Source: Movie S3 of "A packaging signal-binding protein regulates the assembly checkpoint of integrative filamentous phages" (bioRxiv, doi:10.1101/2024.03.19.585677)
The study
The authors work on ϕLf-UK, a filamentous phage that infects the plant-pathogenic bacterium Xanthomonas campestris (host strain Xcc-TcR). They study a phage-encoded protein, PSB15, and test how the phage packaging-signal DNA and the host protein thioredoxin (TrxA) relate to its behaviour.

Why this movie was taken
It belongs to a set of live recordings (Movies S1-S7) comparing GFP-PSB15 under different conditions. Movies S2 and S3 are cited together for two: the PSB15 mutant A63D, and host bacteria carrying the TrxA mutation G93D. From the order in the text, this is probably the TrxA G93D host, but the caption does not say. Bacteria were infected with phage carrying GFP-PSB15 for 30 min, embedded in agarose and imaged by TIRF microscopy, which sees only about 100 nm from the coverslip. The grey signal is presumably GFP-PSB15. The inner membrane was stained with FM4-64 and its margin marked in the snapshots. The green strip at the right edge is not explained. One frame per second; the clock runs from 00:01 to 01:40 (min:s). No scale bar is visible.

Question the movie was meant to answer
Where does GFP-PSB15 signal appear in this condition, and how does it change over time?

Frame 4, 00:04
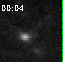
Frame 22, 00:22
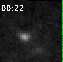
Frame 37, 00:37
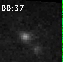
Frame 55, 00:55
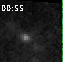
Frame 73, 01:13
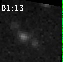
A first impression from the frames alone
One near-surface site keeps PSB15 for about 96 s, through every dip. Frames: the focus that forms at 00:03-00:04 stays compact and close to one place to 01:40. It ends at about half its early signal and never fully disappears. Knowledge: a freely diffusing protein of this size would spread across a bacterium in under a second. Inference: PSB15 is captured at an envelope site or in a bulky complex, and the altered partner (probably TrxA G93D) may block a release step rather than delivery. Delivery clearly still works here. This is the observation most relevant to how thioredoxin could act in filamentous phage assembly.

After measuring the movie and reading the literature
Phage protein lingers in thioredoxin-mutant bacteria, as published
In one movie of one bacterium with altered thioredoxin, a fluorescent phage protein stays at one spot near the cell pole until the clip ends at 100 seconds, which the source paper already reports and plots; whether the same molecules stay there was not tested.

Tests that would settle the cause come first, because none could be run: bleaching recovery, return of normal thioredoxin, an aggregate control, and dwell times of many foci. What follows supports persistence in one cell and is only consistent with a mechanism.

PSB15 brings the DNA of this filamentous phage to the inner membrane at the pole. The reader saw that in movie S3 one focus persists to the end. It does, in 1 of 1 main focus in the only G93D movie. It is unbroken over frames 3-100 at thresholds up to 30% of plateau. Its minimum is 44, while the same search in empty regions never exceeds 17.2. Against a strong wording, it ends at 52% of its early signal, and at a 40% threshold the unbroken run stops at frame 55. It also wanders a few pixels in a registered clip.

Across movies, the two main foci that outlast their clips are the two in conditions that break thioredoxin binding: G93D (S3) and the A63D protein (S2). The other four opened end: unmutated PSB15 after 8 frames, T7A after 10 (a focus reappears at 28-30), F15A after 26 and PS(-) after 25. A second bright focus in the unmutated movie lasts 5 frames. These are author-chosen examples. The 25-frame cases have normal thioredoxin, so long dwell alone does not identify a thioredoxin defect. Fainter spots in S3 are broken or too weak to time.

The release reading is the paper's own. The supplement names S3 as TrxA G93D; Figure 6A shows this focus and Figure 6C plots it, with the fall and the late spike. The text reports mean dwell of 8.23 s against more than 50 s, with polar delivery intact. Figure 5 shows thioredoxin, but not G93D, releasing PSB15 and DNA from liposomes. Figure 1C shows phage yield falling about four orders in the mutant host, and Figure 7 draws thioredoxin at a release step. The more-than-50 s figure has no count, spread or test in the text read, and stated recordings of 30-60 s do not match a 100 s clip.

Untested is whether molecules are held or merely replaced. Polar DcuS clusters exchange with a 62 s half-time while remaining visible, so a lasting focus is not proof of capture. I therefore rate the reader's mechanism partly supported by the movie together with the paper's biochemistry.

The nearest known work is the source paper itself. Nothing new remains except a drop to half signal in one trace, which the A63D focus does not share to that degree.

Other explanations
1) Balanced exchange, with continued arrival at an unchanged or slower rate of departure (about 15%; may coexist with slower release). For: fluctuation and recovery at frames 81-82. Against: liposome release data. Test needed: bleaching recovery; cannot be run. 2) Aggregate or bulky complex (about 10%). For: compact, long-lived. Against: forms within two frames at the pole, and A63D does the same. Test needed: GFP-PSB15 without phage DNA, GFP alone; cannot be run. F15A and PS(-) foci, which lack PS binding, do end, which speaks weakly against inert aggregates. 3) Clip choice or illumination (about 5%). For: onset at frames 2-3 in 5 of 6 clips; authors' chosen examples. Against: similar plateaus (136-173) and one stated laser setting.

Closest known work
Nearest: the source preprint 10.1101/2024.03.19.585677 (opened): same focus, same trace, same release conclusion. What is left as new: nothing beyond an undiscussed fall to half signal, which it also plots. PMC5408679 (passages opened): thioredoxin needed for Ff assembly, not through its cysteine chemistry; no PSB15 or dwell times in the passages found. PMC4280142 (passages opened): polar DcuS-YFP clusters in E. coli exchange with FRAP half-time 62 s; another protein, but shows a lasting polar focus can exchange. PMC10175506 (passages opened): Ff model in which pV delivers DNA to pI/pXI; passages found describe no thioredoxin release step.

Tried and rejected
Saturation, repeated frames, background drift: not the cause. Loss hidden in dips: rejected, 44 against an empty-search maximum of 17.2. A measure that calls everything persistent: rejected, it finds ends in S1, S4, S5, S6 at all five thresholds. Extra foci to raise n: in S1 a second bright focus lasts 23-27 (5 frames), consistent with short WT dwell, and a fainter one is above 18 at 10-21 (12 frames) but never above 34; the S3 side spots are too faint for dwell times. Neighbour brightness explaining the main trace: main and lower-right spots correlate only 0.15. S7 not opened.

